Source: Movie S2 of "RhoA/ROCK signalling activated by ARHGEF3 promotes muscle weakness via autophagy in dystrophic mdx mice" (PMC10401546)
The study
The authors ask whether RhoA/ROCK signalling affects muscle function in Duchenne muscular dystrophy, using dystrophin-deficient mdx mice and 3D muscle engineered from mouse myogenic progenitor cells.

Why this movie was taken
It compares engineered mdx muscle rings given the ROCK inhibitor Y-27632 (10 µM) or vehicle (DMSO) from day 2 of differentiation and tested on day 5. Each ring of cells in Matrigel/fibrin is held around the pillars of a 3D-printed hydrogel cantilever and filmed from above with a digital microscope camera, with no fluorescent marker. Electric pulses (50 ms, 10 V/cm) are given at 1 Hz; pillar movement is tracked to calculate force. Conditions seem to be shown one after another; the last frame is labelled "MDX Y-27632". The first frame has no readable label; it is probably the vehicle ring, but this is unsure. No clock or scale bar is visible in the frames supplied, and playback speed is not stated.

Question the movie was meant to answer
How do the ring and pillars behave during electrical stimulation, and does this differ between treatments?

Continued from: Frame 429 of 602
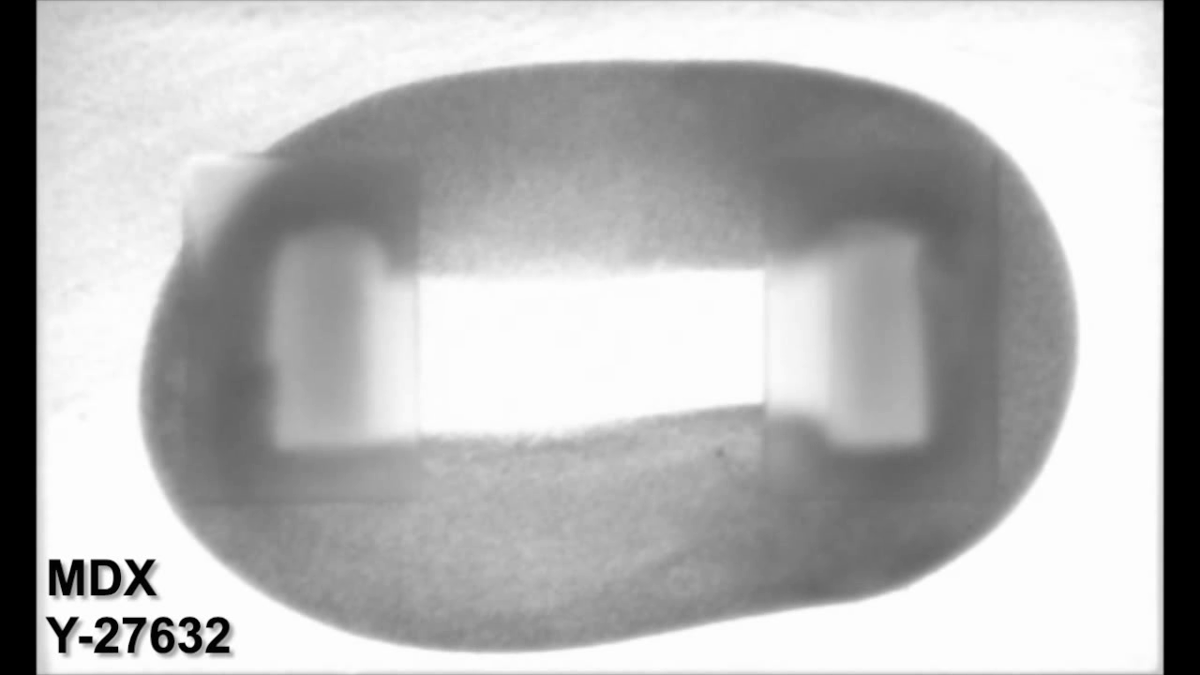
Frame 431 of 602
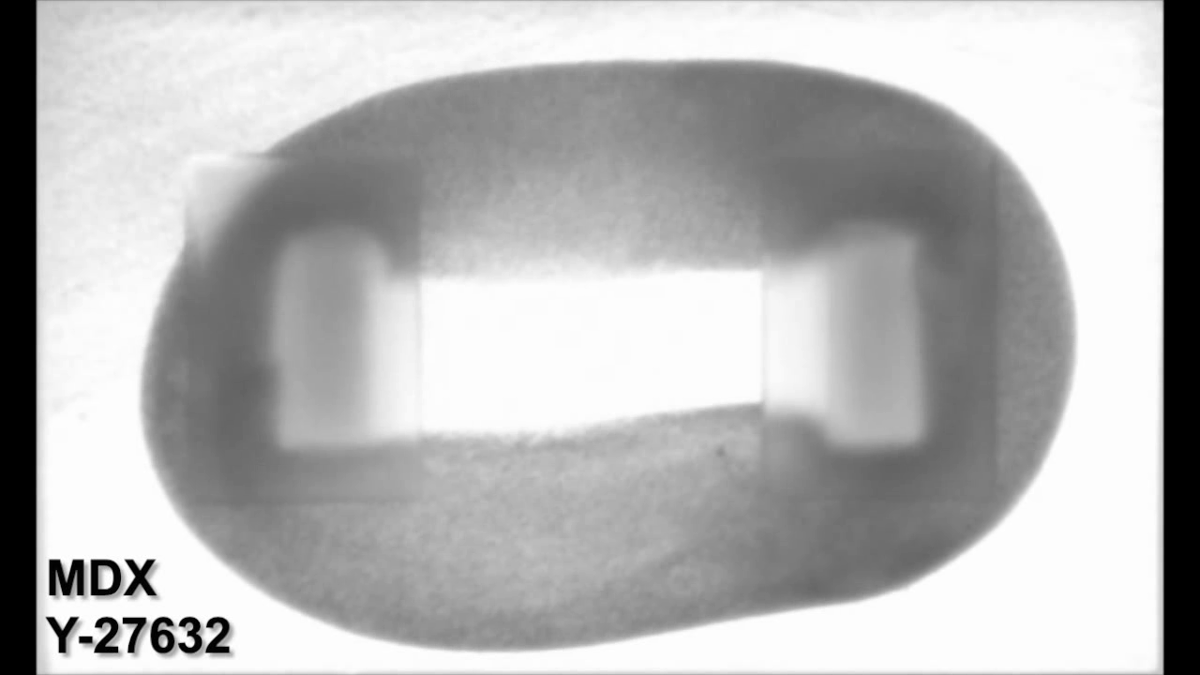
The Y-27632-treated ring begins a third contraction, and its myotubes are following a regular beat. Within two frames both inner pillar edges move toward each other and both ring ends follow inward, narrowing the gap by about 1.1% from rest, much as at the start of the previous twitch.

Three onsets now lie 30 frames apart, which would be 1 Hz at the assumed 30 frames per second. The control kept the same spacing, so pulse-driven twitching is far more likely than spontaneous contraction, though no pulse is marked. In skeletal muscle generally, a repeatable response needs the membrane to recover and SERCA to refill the calcium store between pulses; the similar early pull suggests these myotubes manage this, with no fatigue evident so far.

The stronger movement relative to the control is present from the first moments of each beat. That would fit more myotubes, or more mature ones, pulling together, but also more compliant pillars under this ring.

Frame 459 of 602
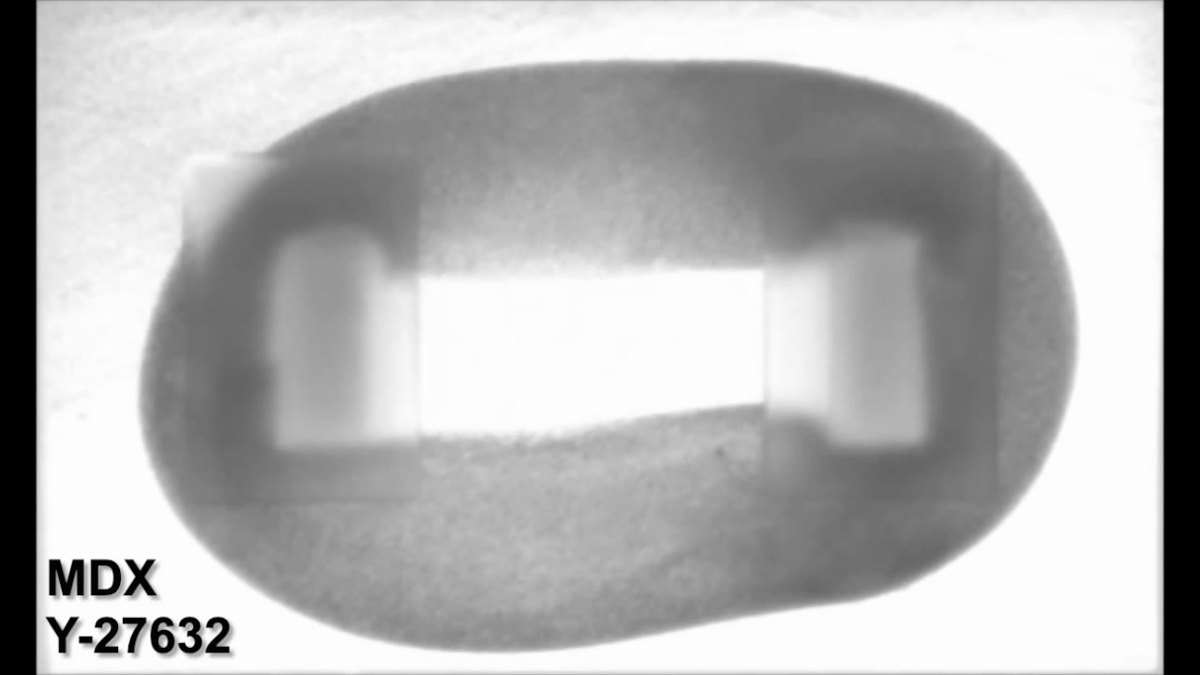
The Y-27632-treated ring completes its third twitch and returns to rest, much like the second. The arms pull hardest near frame 435, narrowing the gap by about 1.5%, and release straight away: a little over half of the pull is left at frames 437–439 and only about a tenth by 443. A faint remainder fades before frame 459, just before the next beat would be due.

The matching pull and recoil suggest that calcium is cleared and cross-bridges detach well before the next pulse. The myotubes therefore do not fuse their twitches or build residual tension, and SERCA function is probably adequate at this pace, although calcium is not measured here.

The strongly shortened phase fills roughly a third of the cycle. The peak again stands at about twice the control's average, so the difference between the two rings holds from beat to beat and is not a matter of one unusual twitch.

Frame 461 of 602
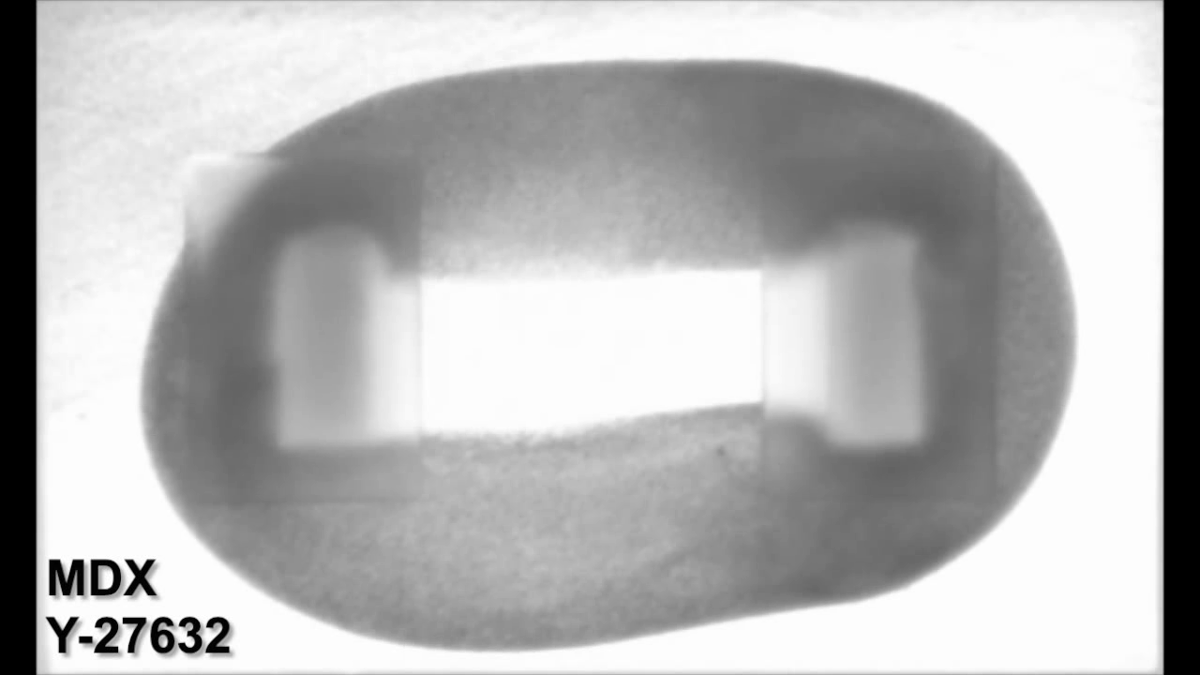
The Y-27632-treated ring starts a fourth twitch on schedule, 30 frames after the third onset. From rest, both pillars and both ring ends move toward each other, narrowing the gap by about 1.1% within two frames. The peak and release are still to come.

Four evenly spaced onsets make pacing by the pulses the likely explanation, since spontaneously twitching myotubes usually keep looser time. The similar early shortening suggests that the myotubes re-excite and release enough calcium on each beat, with no obvious fatigue or build-up, though a small change would be hard to measure.

The two pillars move by nearly equal amounts, so the arms load both sides of the ring together even though the band sits lopsidedly on its pillars. The speed of this first pull again suggests that many myotubes are activated almost at once.

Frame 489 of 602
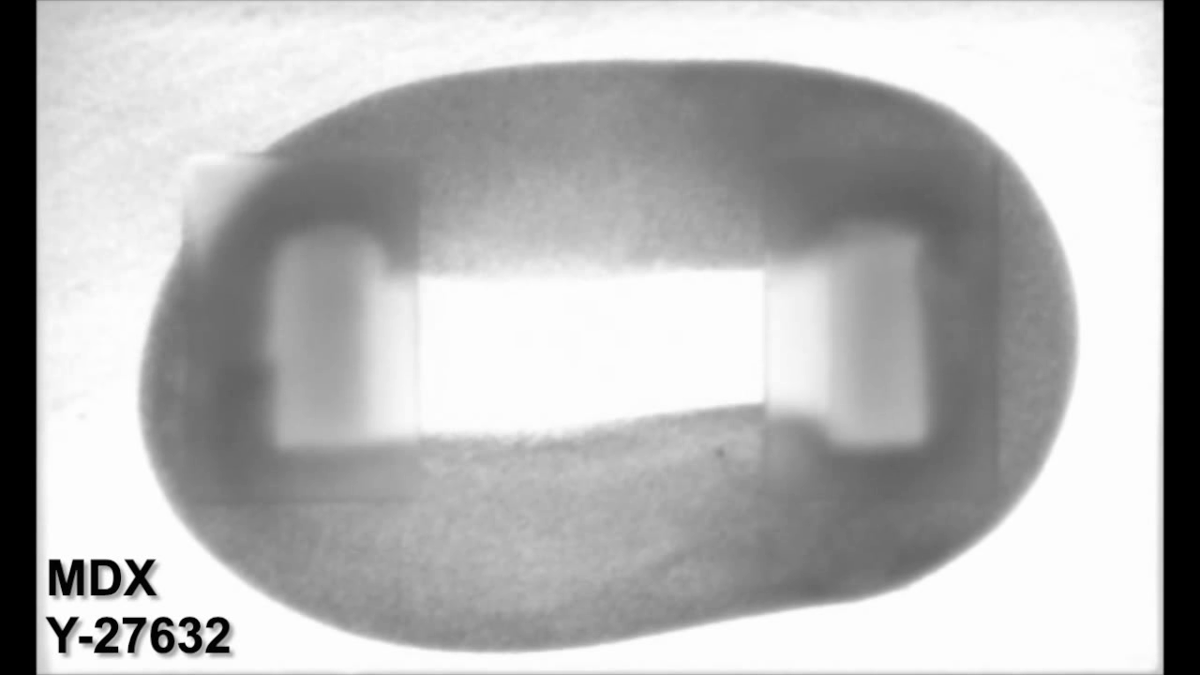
The Y-27632-treated ring completes its fourth twitch and returns to rest on the same schedule as the third. The arms shorten a little further to a peak near frame 465, with the gap about 1.3% narrower, and then release: about two thirds of the pull is left at frames 467–469 and less than a tenth by 473. The tissue stays close to rest from about frame 477.

At the assumed 30 frames per second, the pull outlasts a 50 ms pulse, which would cover only one or two frames. The twitch's length is therefore probably set by how long calcium stays high and cross-bridges stay attached, together with the stretchiness of tissue and pillars, though so long a pulse might trigger more than one action potential.

Dystrophic muscle often leaks or mishandles calcium in other work [PMC3605002], but relaxation here finishes well before the next beat, with no visible residual tension. The control also relaxes between its beats, so clearing calcium in time is not something that ROCK inhibition can be credited with.

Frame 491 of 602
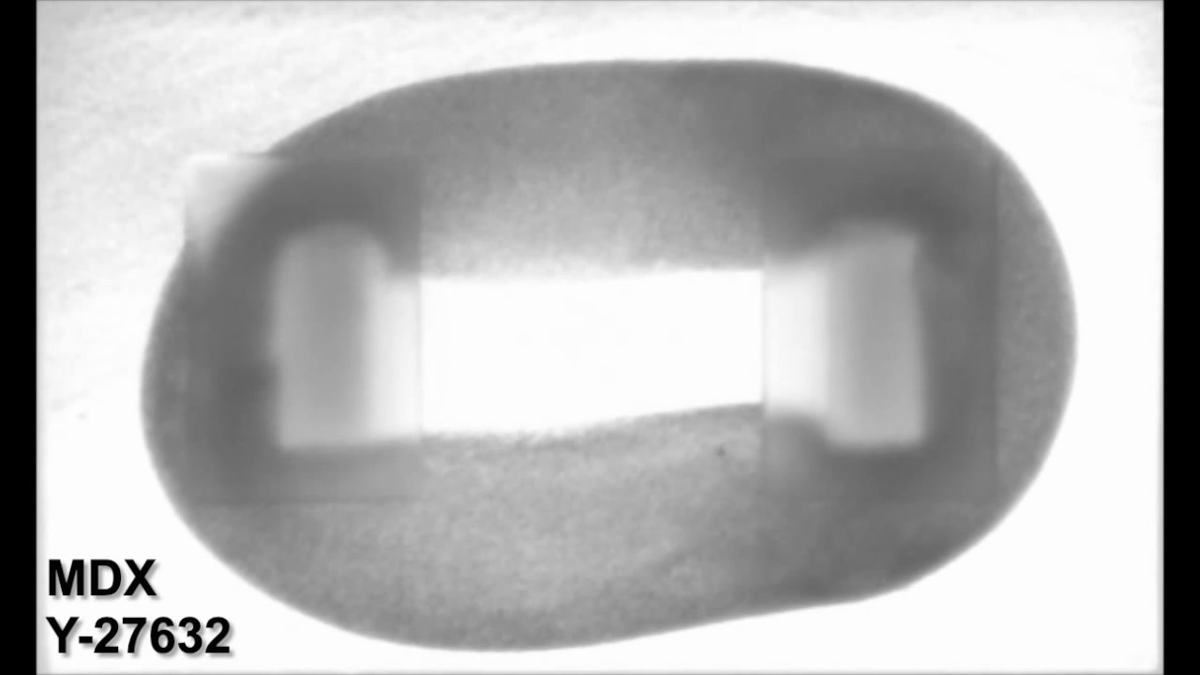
The Y-27632-treated ring begins its fifth twitch, again 30 frames after the last onset. Within two frames both inner pillar edges move toward each other and both ring ends follow, narrowing the gap by about 1.2%, most of the full excursion of earlier beats. The myotubes therefore shorten quickly and nearly together, as expected if each pulse depolarises many of them at once. The similar pull over five beats gives no sign of fatigue or of failing grip on the pillars, though a small loss would be hard to see.

The control ring kept the same rhythm, with beats averaging about 0.6% of the gap, so the two rings can be compared like with like in timing. The treated ring moves its pillars about twice as far. Since both are probably paced alike, the difference lies in how much shortening each beat produces, not in how often the myotubes respond. Better myotube maturation under the inhibitor is one explanation; a ring-to-ring difference in cells or pillars is another.

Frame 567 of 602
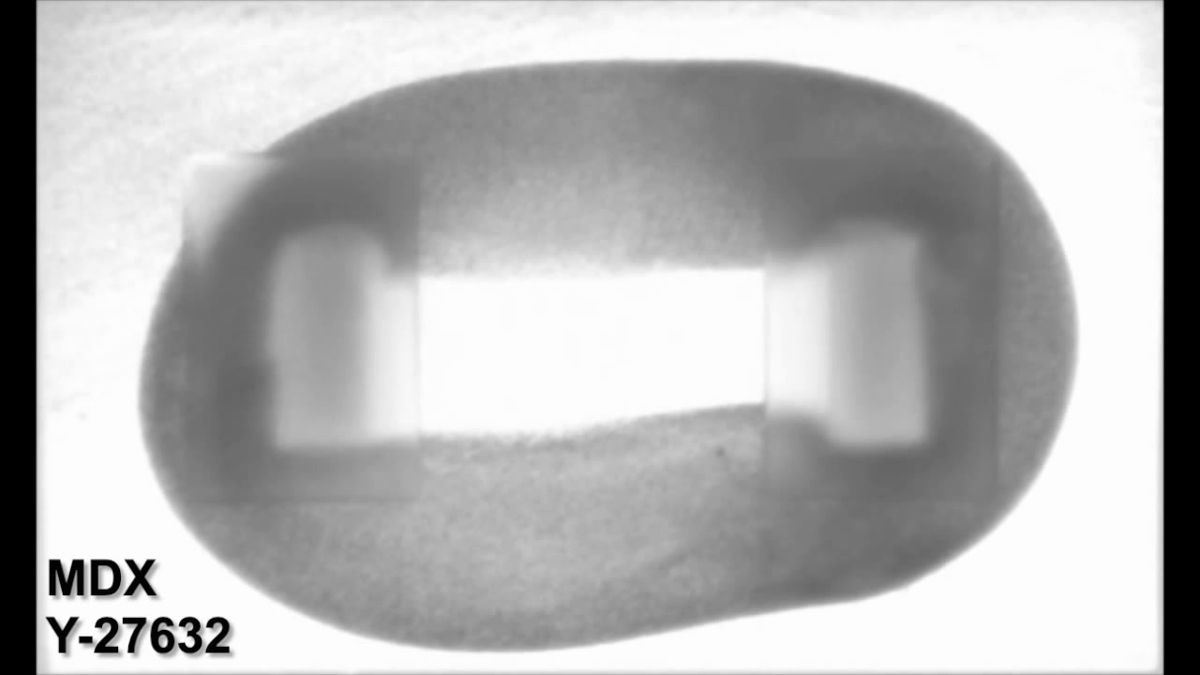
The Y-27632-treated ring finishes its fifth twitch and completes a sixth and a seventh at the same pace. After the pillars part, the arms shorten abruptly again by frames 521 and 551, reach their peaks near 525 and 555 with the gap about 1.4–1.5% narrower, and have mostly released by about 533 and 563. By the current frame the ring is back at about its earlier resting width.

The myotubes therefore keep re-exciting, releasing and clearing calcium, with no loss of shortening or creeping resting tension. A stable rest position also suggests that the gel and its grip on the pillars hold up. In other work, dystrophin-deficient muscle is especially prone to strength loss when stretched while active [PMC6995146]. These myotubes shorten against compliant pillars, so a few steady beats barely test that fragility, and they do not show that ROCK inhibition protects it.

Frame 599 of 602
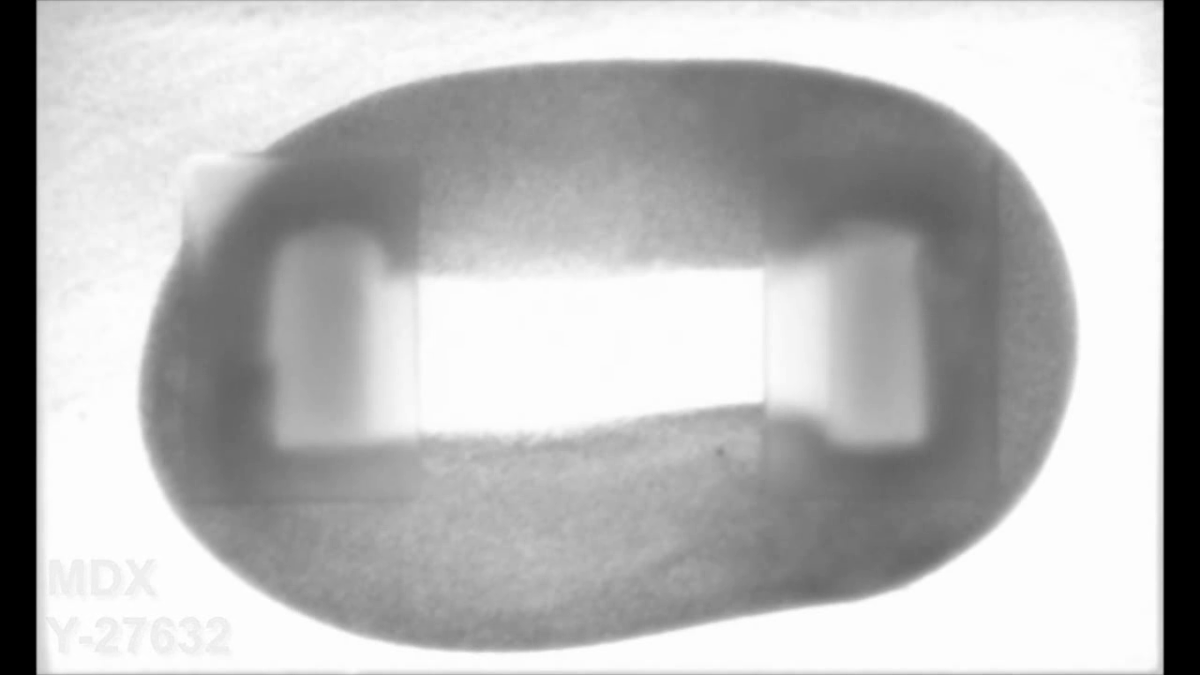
The Y-27632-treated ring completes an eighth twitch, again on the 30-frame rhythm. The arms are at rest through frame 579; by 581 both pillars and both ring ends have moved inward, reaching a peak near 585 with the gap about 1.3% narrower. Most of the pull is gone by 593, and the ring is back at its resting width at frame 599.

The myotubes therefore still re-excite and relax on each beat, with no visible fatigue, residual tension or loss of grip on the pillars. Sarcomeric contraction persists under ROCK inhibition, as expected if troponin-regulated myosin drives the twitch.

Over eight beats each, this ring narrows its pillar gap by about 1.4% and the control by about 0.6%. The treated ring thus moves its pillars roughly twice as far, which would mean greater twitch force if the pillars are equally stiff. One ring per condition cannot show that the drug is the cause, and this ring's broader arms mean that force per cross-section may differ less than total force.

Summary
Mdx muscle cells compacted their gel into a ring that works as a small muscle. In skeletal myotubes generally, a pulse triggers calcium release, calcium-activated myosin shortens the arms, and relaxation follows as SERCA clears the calcium. Here the pillars act as springs, bending inward and then probably re-stretching the tissue.

Each ring is shown as a still under its title at first (to about frames 65 and 361) and then twitches eight times. The control ring contracts about every 30 frames, with peaks near 77, 105, 137, 165, 197, 231, 257 and 285, narrowing the pillar gap by about 0.6% on average (roughly 0.5–0.9%). The Y-27632 ring (from 303) contracts at 371, 401, 431, 461, 491, 521, 551 and 581, narrowing the gap by about 1.4% (1.3–1.5%). In the treated ring most of the pull appears within two frames, peaks about four frames later than its first appearance, falls to half about ten frames after onset and is largely gone by 12–14. The shared 30-frame spacing matches 1 Hz if playback is 30 frames per second. Neither ring tore, drifted in resting length or visibly fatigued.

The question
For these two rings the movie answers it. Both draw their pillars inward together and let them return, at the same regular pace, so both are probably following the pulses, though no pulse is marked. The treated ring moves its pillars more on every beat: about 2.3 times as far at the inner pillar edges and about three times as far at the ring ends (for example 375, 405 and 585 against 77, 137 and 285). Even its smallest beat exceeds the control's largest. Sarcomeric contraction therefore persists under ROCK inhibition and is stronger in this ring.

As context, in the paper's other movie an mdx ring at day 5 moves its ends only about a third as far as a wild-type ring, so a weak pull is not peculiar to this control; the treated ring falls between the two. What the movie cannot show is that the drug caused the difference, or by how much force rose: there is one ring per condition, pillar stiffness is not given and tissue depth is hidden. Several rings on calibrated pillars are needed.

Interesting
First, the treated ring has arms about a fifth broader than the control's, with paler tissue toward their inner edges (301 against 401). ROCK inhibition may weaken compaction or alter where cells settle, and broader arms could hold more myotubes and so pull harder. The difference in shape is clear but the cause is uncertain, since casting could explain it. Replicate rings, width tracked from day 0, and cross-sections stained for nuclei and myosin heavy chain would separate more muscle from stronger muscle.

Second, the treated ring shortens in a few frames but relaxes over roughly ten, with a faint tail. Slow calcium clearance, slow cross-bridge detachment or tissue viscosity could set this. I am fairly sure of the asymmetry, less so of its exact shape because the compressed movie repeats some frames, and not of any drug effect. Calcium imaging alongside pillar tracking, with SERCA inhibition and a control ring, could separate them.

Third, the ring ends move almost as far as the inner pillar edges in the treated ring, but only about two thirds as far in the control. The control's tissue behind the pillars may stretch and absorb some of the shortening, or its band may sit at a different height on the pillars. The control's movements are small, so confidence is low. Side views and strain maps around the whole ring, including the wrap behind each pillar, would tell.

